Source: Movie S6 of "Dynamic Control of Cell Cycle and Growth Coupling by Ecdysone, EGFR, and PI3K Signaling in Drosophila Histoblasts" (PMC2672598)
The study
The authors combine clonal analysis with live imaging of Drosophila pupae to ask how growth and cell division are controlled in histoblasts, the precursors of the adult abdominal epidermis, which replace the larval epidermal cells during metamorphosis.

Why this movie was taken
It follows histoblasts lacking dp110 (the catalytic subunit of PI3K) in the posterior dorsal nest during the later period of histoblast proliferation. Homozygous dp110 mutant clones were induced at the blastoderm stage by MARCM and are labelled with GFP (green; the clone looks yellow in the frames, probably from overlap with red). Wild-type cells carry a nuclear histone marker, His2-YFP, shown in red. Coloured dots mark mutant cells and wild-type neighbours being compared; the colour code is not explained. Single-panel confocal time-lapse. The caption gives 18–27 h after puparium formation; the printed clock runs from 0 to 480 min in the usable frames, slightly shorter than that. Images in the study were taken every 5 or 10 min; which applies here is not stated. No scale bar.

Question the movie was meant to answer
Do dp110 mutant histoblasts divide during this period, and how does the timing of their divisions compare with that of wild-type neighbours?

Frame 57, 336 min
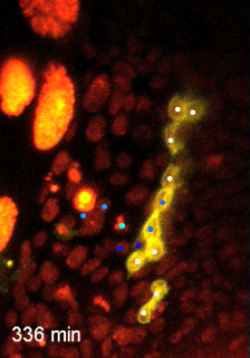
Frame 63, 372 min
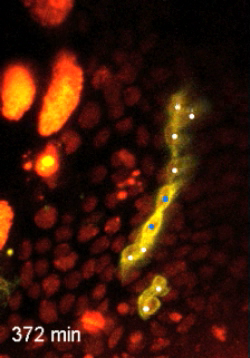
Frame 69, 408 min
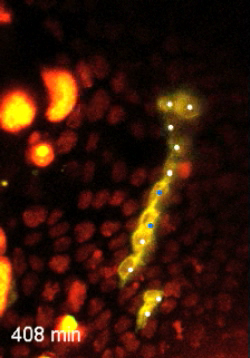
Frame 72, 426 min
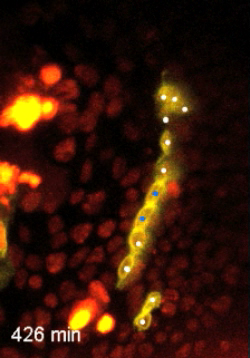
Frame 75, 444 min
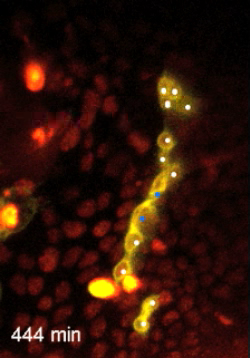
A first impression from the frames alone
A hemocyte-like body reaches the larval border before the giant nuclei collapse. The bright-cored body stays near the border of the nest for hours, then sits just under the elongated giant nucleus by 372 min. That nucleus narrows from about the same time, and collapse of the neighbouring nuclei follows at about 396-426 min. In the first episode a similar body also appears nearby as a nucleus condenses (120 min). If these bodies are hemocytes, they may sense a pre-death signal or help to push larval cells into death rather than only clean up. The order is seen; hemocyte identity and causation are inference, and two episodes could coincide by chance.

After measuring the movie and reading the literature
Scavenger-like cells visit dying larval cells; no triggering shown
In one fly pupa, bright-cored, probably scavenging cells wander among the larval nuclei: one approach came before a nucleus collapsed, but in another death the nucleus condensed first and two closer earlier visits were harmless, so the movie gives no good sign that scavengers sense or start the deaths.

Untested first: there is no hemocyte marker, caspase reporter, larval membrane or ablation here, and three timed deaths in one pupa cannot support a random-arrival test. Identity and cause are inference.

During metamorphosis polyploid larval epidermal cells die as histoblasts spread, and hemocytes remove the remains. The first reader noticed a bright-cored body that reaches the elongated giant nucleus before it collapses, and asked whether hemocytes sense or promote the deaths.

The body is real: a compact, near-saturated core in a dimmer rim, moving fast. At 372 min it moves under the elongated nucleus, core-to-edge distance going from 54 to 28 px. Overt collapse follows at about 408-432 min. So arrival precedes overt collapse clearly in one of three timed deaths.

The first episode runs the other way. The upper nucleus goes from 39 to 404 near-saturated pixels between 102 and 108 min, when the first body is only appearing about 160 px away; it reaches the neighbourhood by 126 min. A second body separates from the condensed nucleus itself. The bodies look like phagocytes carrying chromatin from earlier deaths, or fragments of them (inference).

Did closer visits kill? Bodies came to 16 px of the elongated nucleus at 162 min and 9-18 px at 210-222 min, nearer than at 372 min. Neither of these two bouts was followed by collapse for over three hours.

Other measurements are less kind to either reading. The elongated nucleus lost about 11% before the arrival, but an earlier 9% drop was harmless; its fast shrinkage begins at 363 min (354-366), nearly a tie with arrival. The left nucleus lost 9% with the core more than 85 px away, but the frame edge cuts it, and the body comes from 45 to about 30 px as it condenses. This death is undecided. Focus could contribute to both area losses.

Other movies cannot test this: three show prepupal stages without comparable death in the sampled frames, and the late one labels only cadherin.

The source passages and viewed figures do not discuss hemocytes or this order. The nearest paper states that caspase activation precedes extrusion and engulfment by haemocytes. Late larval deaths cluster, and loaded embryonic macrophages still move to corpses. Hemocyte feedback onto caspases is known in abnormal discs.

I conclude: most likely (about 80%) ordinary corpse clearance at a border where deaths cluster. Early sensing rests on one arrival and is not excluded.

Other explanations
1. The phagocyte senses an early dying state before condensation (about 12%). For: it arrives about 36 min before overt condensation and near the start of fast shrinkage. Against: it was in the border region for hours; one arrival only.
2. The phagocyte triggers or hastens death (about 5%). For: fast shrinkage begins close to arrival (363 versus 372 min), and the left nucleus condenses as the body comes within about 30 px. Against: the break is slightly before arrival; two closer visiting bouts were harmless; in episode 1 condensation came first.
3. The bodies are free apoptotic fragments, not phagocytes (about 15%, overlaps with the main account). For: one comes off a dying nucleus. Against: rim, persistence for hours, fast moves.
4. Area loss partly reflects focus or framing. For: the elongated nucleus moves up and its upper end blurs; the frame edge cuts the left nucleus. Not excluded; it weakens both the narrowing-on-arrival claim and the shrinkage-before-arrival counterclaim.
5. Tissue-level clustering of deaths, as published. Compatible with the main account; would explain the near-synchrony without hemocytes.

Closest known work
Nearest: PMC13615693 (opened, passages). States, citing Ninov 2007 and Nakajima 2011, that caspase activation in delaminating larval cells precedes basal extrusion and engulfment by circulating haemocytes. Same tissue and the same order as episode 1 here. Left as new: only one pre-collapse arrival, without marker. The two cited originals were not found by search and not read.
PMC11472926 (opened, passages): larval cells die singly early and in clusters later, with near-simultaneous nuclear breakdown. Same cells; a route to adjacent collapses without hemocytes.
PMC7612538 (opened, passages): fly embryo macrophages migrate to apoptotic cells regardless of corpse burden; recruitment and uptake take about 5-7 min. Similar behaviour, different stage.
PMC5779227 (opened, passages): hemocytes signal back to raise JNK and caspase activity in tumorous or undead discs. Precedent for the causal idea in another tissue and an abnormal state.
PMC9641648 (opened, passages): hemocyte ablation is early pupal lethal; larval epidermal death not addressed in the passages returned.
PMC3314956 (opened): word search returned no hemocyte passage.
PMC3863427 (abstract only): ecdysone activates hemocyte motility at metamorphosis.

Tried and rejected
Fixed-threshold nucleus area was set aside because dimming lowers it and touching bodies merge; replaced by a contour relative to each nucleus's own peak. The automatic core tracker slipped at some frames (39, 42, 55), so positions were checked against images. The saturation count detects the visible first death, a positive control for condensation. Rejected on review: the statement that the left nucleus dies without contact (the body's core comes to about 30 px and cell outlines are invisible), and the claim that shrinkage clearly precedes arrival in episode 2 (an earlier drop of about 9% was harmless). Early movies cannot serve as arrival controls. No random-arrival statistic: too few nuclei, uncertain body identity.

